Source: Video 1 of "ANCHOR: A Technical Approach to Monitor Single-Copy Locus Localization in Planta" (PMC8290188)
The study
The authors adapt to Arabidopsis thaliana a bacterial DNA-labelling system, ANCHOR. One transgene carries a 1-kb parS target sequence and a gene for ParB fused to GFP; ParB binds parS and oligomerizes over it and the adjacent DNA. The line used, T2F, has a single insertion on chromosome 5.

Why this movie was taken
It is part of the live-cell imaging of roots. The single grey channel is taken to be ParB:GFP: bound ParB should form a spot at parS, while unbound ParB diffuses in the nucleoplasm. The text says Movies 1 and 2 show meristematic or elongated root cells without saying which is which; the long, narrow shape here suggests an elongated cell, but this is not certain. One panel, 50 frames; the printed clock runs from 00:00 to 04:54 (min:s), about 6 s per frame. Which of the paper's confocal microscopes was used is not certain. The scale bar's length is not given.

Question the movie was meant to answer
What do the position and brightness of the ParB:GFP signal do over about 5 min in a living root cell?

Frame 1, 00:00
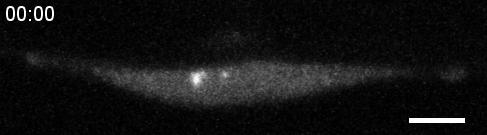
The long spindle of ParB:GFP is most likely the nucleus of a single root cell. Its tapered, stretched form fits the nuclei of differentiated root cells, which are commonly spindle-shaped and pressed aside by the vacuole (PMC8222917). Inside it, ParB has two pools. Free ParB:GFP diffuses through the nucleoplasm and gives the even glow that outlines the nuclear body, while ParB bound at parS recruits more ParB onto neighbouring DNA, concentrating enough GFP to mark the chromosome 5 insertion. The much fainter strands and small patches beyond the tapered ends, and a dim haze beside the nucleus, need not be nuclear; they may be cytoplasm or autofluorescence.

Two foci stand out now, both in the central, wider part of the nucleus near the same edge and about half a scale bar apart: one large, bright and slightly irregular, the other small and much fainter. With one insertion site, they could be the two homologous copies if this plant is homozygous. Elongating root cells commonly endoreduplicate, so the large focus may instead hold several clustered sister copies and the small one a separated copy. Unequal ParB loading or different depths in the optical section could also explain the difference; one frame cannot decide.

The movie will test how far interphase chromatin lets these loci move, whether they shift relative to each other or with the whole nucleus, and whether the ParB assemblies stay stable over five minutes.

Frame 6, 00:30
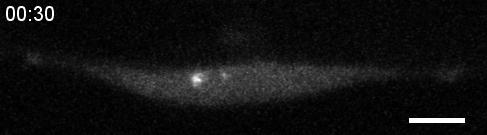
Both parS foci stay put for these 30 s: they keep their spacing and their place near the nuclear edge, and the nucleus itself neither drifts visibly nor changes shape. Interphase chromatin therefore seems to hold the loci in small territories, with any movement too small to separate from noise here.

The large focus is not uniform. A shoulder on the side facing the small focus is already present at 00:00 and 00:06, merges into a compact body at 00:12, shows as a lobe at 00:18 and is weaker by 00:24–00:30. This is compatible with several closely clustered parS copies jostling on the tether of their chromatin, as expected in an endoreduplicated nucleus. Reshaping of a single ParB-coated domain, or slight movement in depth, could look similar.

The nucleoplasmic ParB:GFP dims by about a fifth and both foci decline too. That is more likely bleaching than ParB leaving parS, since both foci persist while the free pool falls with them.

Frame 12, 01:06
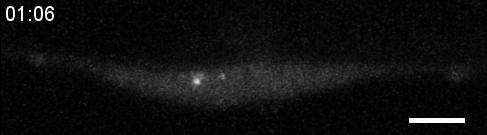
The two parS foci stay confined in the same part of the nucleus for a further 36 s, but they draw slightly together: their separation falls gradually from about 0.50 to 0.47 of the scale bar. A change this small and slow is what tethered chromatin, flexing locally, would give, though a slight tilt of the nucleus would shorten the projected distance in the same way. The pair also shifts slightly inward, which could be drift of the nucleus rather than travel through chromatin.

The large focus keeps alternating between compact (00:36, 00:48) and uneven (00:42, 01:00), with no lobe lasting or moving away. This weakens the earlier case for jostling copies: noise or small shifts in depth explain frame-to-frame changes equally well, though clustered copies are not excluded. The small focus flickers too and ends fainter, but never disappears.

The nucleoplasmic ParB:GFP dims by about another fifth along with the foci, so bleaching of both pools remains the likeliest explanation; a slight change of focus could add to it. The absence of nucleoplasmic brightening does not rule out release from parS, because even at the start the large focus held only about 4% of the nuclear GFP signal, too little to show once diluted.

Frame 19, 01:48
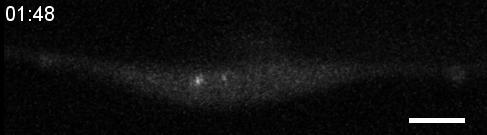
The chromosome 5 loci flex slightly on their chromatin tethers without leaving their territory: the foci come closest at 01:18–01:24, about 0.45 of the scale bar apart, and then part again to about 0.48. Tilt of the nucleus could also contribute to this small reversible change.

Cytoplasm around the nucleus probably moves relative to them. A faint patch beyond the nuclear end nearer the large focus creeps inward by roughly a tenth of the scale bar, the patch beyond the other end shifts the same way by about half as much, and the dim haze beside the nucleus drifts in that direction too. These signals keep nearly constant brightness while the nucleus dims, so they are probably not part of its bleaching ParB:GFP pool. Streaming cytoplasm or autofluorescent material fits better. The nuclear outline itself shortens slightly, which could be real deformation or a small change of focus.

The small focus is compact at 01:18–01:24 and more diffuse by 01:36–01:48, while the large one changes outline without splitting. Both persist over a dimming nucleoplasm, consistent with stable ParB assemblies, bleaching and noise.

The blank margin opening at the frame edge suggests the frames were aligned after recording, which can hide drift of the nucleus; the spacing between foci is the sounder measure.

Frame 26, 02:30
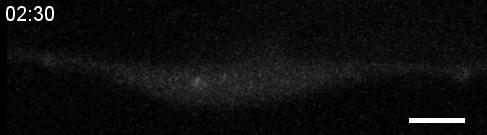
The large parS focus now loses contrast against the nucleoplasm: it is clear through 02:12, then from 02:18 to 02:30 falls about 20–35% below its own fading trend without moving away. Free ParB:GFP still fills the nucleus at a slowly falling level, so uniform bleaching alone explains this less well. The locus may be slipping out of the focal plane, or bound ParB may bleach faster than it is replaced. Some ParB loss is also possible.

The small focus almost vanishes at 02:00, is sharp again at 02:06, weakens at 02:12 and is barely detectable at 02:24–02:30. A full return within 6 s favours depth changes or noise over lost and rebuilt ParB. The foci meanwhile recover their wider spacing, about half a scale bar.

The faint patches beyond both nuclear ends shift slightly in the same direction relative to the foci, by about as much as the blank margin grows. In the unaligned field the patches would therefore be nearly still and the loci would be sliding between them, toward the patch nearer the large focus. The nucleus may be moving through a stationary cytoplasmic layer, or chromatin may be shifting inside it.

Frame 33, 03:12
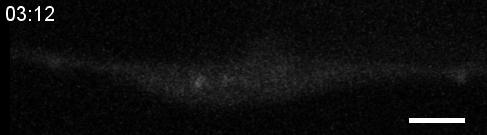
The ParB assemblies at the parS loci are evidently still in place. The large focus regains contrast at 02:36–02:42, then weakens again and looks broader after 03:00. The small one returns at 02:36, stays faint but present, is clearest at 03:00 and is weak by 03:12. Recovery in the same places, within a dimming nucleoplasm, argues that the fading up to 02:30 came mainly from small depth changes and noise rather than lasting loss of ParB. The molecules need not be the same ones: another ANCHOR complex in human cells turns over with a half-life of about 50 s (PMC7205306), so these assemblies may persist while exchanging ParB with the free pool. Foci this weak no longer give a reliable readout of bound ParB.

The loci stay confined: their spacing, about half the scale bar, varies only slightly and with no trend. The large focus elongates briefly at 02:48, but no separate copy leaves it.

The patch near the large focus moves inward by about another tenth of the scale bar, spread over the whole interval, while the opposite patch shows no net shift, so the two draw slightly together. Sliding of the loci between fixed landmarks is therefore not the whole story. The patches hold their brightness as the nucleus dims, so cytoplasmic material beyond the nucleus is probably rearranging as well.

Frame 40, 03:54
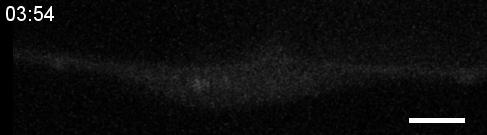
The parS loci still hold ParB:GFP and stay confined. The small focus is clear at 03:18, fades to nothing distinguishable at 03:36–03:42, reappears at 03:48 in the same place, still about half a scale bar from the large one, and is only just detectable at 03:54. An assembly that dissolved and re-formed in place within a few frames seems less likely than a persistent one near the detection limit, flickering through noise and small changes in depth.

The large focus is visible throughout: fairly compact at 03:18, weak and elongated at 03:36, broader at 03:54. It sheds no separate copy, so these shapes do not help count the parS copies inside it.

Both patches beyond the nuclear ends now move the same way relative to the loci, the one near the large focus only slightly and the far one by about an eighth of the scale bar, as the blank margin also widens. This again suggests the loci sliding toward the near end, hidden by alignment. The haze beside the nucleus has drifted the same way and now looks like a bulge. It has hardly changed brightness while the nucleus dimmed around it, so it is more likely neighbouring cytoplasm becoming conspicuous than the nucleus changing shape.

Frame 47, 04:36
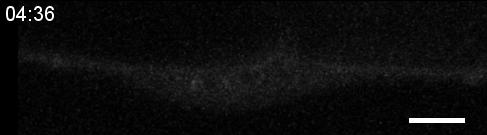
The parS loci still do not travel through the nucleus, even as their ParB:GFP signal sinks towards the nucleoplasmic level. The large focus contracts from a broad patch at 03:54–04:00 to a compact spot at 04:12 and 04:24. At 04:30 it spreads into two weak lobes, and at 04:36 it is a faint single spot again. The small one is only just detectable from 04:00 to 04:18, is lost at 04:24 and is visible again at 04:30, about as strong as either lobe and still about half a scale bar away. With so little GFP left unbleached, noise or a slight depth change could produce both the lobes and the fading. A dip of one or two frames therefore shows neither that parS copies have separated nor that ParB has left the DNA.

The patch beyond the far end of the nucleus shifts outward by about a twelfth of the scale bar, as much as the blank margin widens, while the near patch moves less in the same direction. The distance between the patches hardly changes. That fits loci and nearby nucleus sliding past nearly stationary cytoplasmic landmarks, with the alignment transferring the motion to the landmarks; the spacing of the loci is little affected.

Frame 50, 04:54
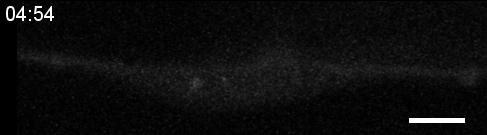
The parS loci end the movie close to where they began relative to each other, with focal ParB:GFP still present at both. The large focus, faint at 04:36, is somewhat clearer from 04:42 to 04:54 in the same place. The small one is faint at 04:42 and 04:48 and sharpens to a point at 04:54, about 0.52 of a scale bar away after a slightly wider spacing near 0.55 at 04:36–04:42. This recovery supports the view that the 04:30–04:36 weakening was noise or a change in depth rather than lasting ParB loss.

The patches beyond the nuclear ends are almost still over these 18 s, and so is the blank margin: the relative sliding of loci and surroundings has paused.

Over five minutes, then, chromatin keeps both loci confined relative to each other, and the overall dimming is probably mostly bleaching. ParB exchange and the number of parS copies in each focus remain unresolved.

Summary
The nucleus, probably in an elongated root cell, holds free ParB:GFP in the nucleoplasm and ParB assembled on parS at chromosome 5. At 00:00 the bound pool forms one large, bright focus and one small, faint focus. Chromatin holds the pair about half a scale bar apart: the gap shrinks smoothly from 0.51 to 0.45 by 01:18–01:24, widens to about 0.50 by 02:18 and ends near 0.52. Both pools dim, probably mainly by bleaching. The large focus dips below its fading trend at 02:18–02:30, and both foci repeatedly fade and return in place through 04:54.

Faint patches beyond the nuclear ends, and a haze beside the nucleus, barely dim while nucleoplasmic signal falls more than threefold. They are probably cytoplasm or autofluorescence rather than nuclear tips or a bulge. Both patches shift the same way relative to the foci, by about 0.35–0.45 scale bar, and the alignment margin grows by about 0.3. Sliding of the loci past nearly fixed surroundings explains most of this, with some cytoplasmic movement added.

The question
The movie answers partly. Relative position is clear: both parS foci persist and neither travels away from the other (00:00, 01:24, 04:54), showing local confinement. This agrees with homologous lacO loci keeping a nearly constant distance in living Arabidopsis root nuclei (PMC4457028). Movement relative to the whole nucleus is not settled, because the frames appear aligned and the nuclear outline shifts around the foci. Brightness falls strongly in both foci and nucleoplasm (compare 00:00, 02:30, 03:54). Reappearance of the small focus at 02:06, 03:48, 04:30 and 04:54, and of the large one at 02:36–02:42, argues against lasting disassembly. In the companion movie of a round nucleus, brighter foci also flicker and partly recover. Bleaching, noise and depth changes prevent the movie from measuring ParB binding or exchange.

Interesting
First, one insertion gives two unequal foci. They may be homologues, or clustered and separated sister copies in an endoreduplicated nucleus. Two foci are certain, their identity is not; z-stacks with DNA-content measurement, in hemizygous and homozygous plants, would test this.

Second, the loci draw nearer one end of the nucleus and its outside patch while the visible nuclear body shortens slightly. Root nuclei are known to move while changing shape (PMC8222917), so cytoskeletal forces might slide or roll the nucleus, or move chromatin inside its envelope. The shift is fairly clear, its cause uncertain, and a focus change could mimic the new outline. Unaligned 3D imaging with an envelope marker, with and without actin inhibitors, would separate these.

Third, the large focus loses contrast over the movie, yet its excess signal fades no faster (time constant about 130 s) than the bleachable part of the nucleoplasm (about 105 s). About a quarter of the initial nucleoplasmic signal does not bleach on this time scale and swamps the foci late on, so lost contrast need not mean lost ParB. Similar fading is also expected if bound and free ParB exchange within about a minute, as another ANCHOR complex does in human cells (half-life about 50 s, PMC7205306). FRAP of a focus, with z-stacks and varied laser dose, would test it.

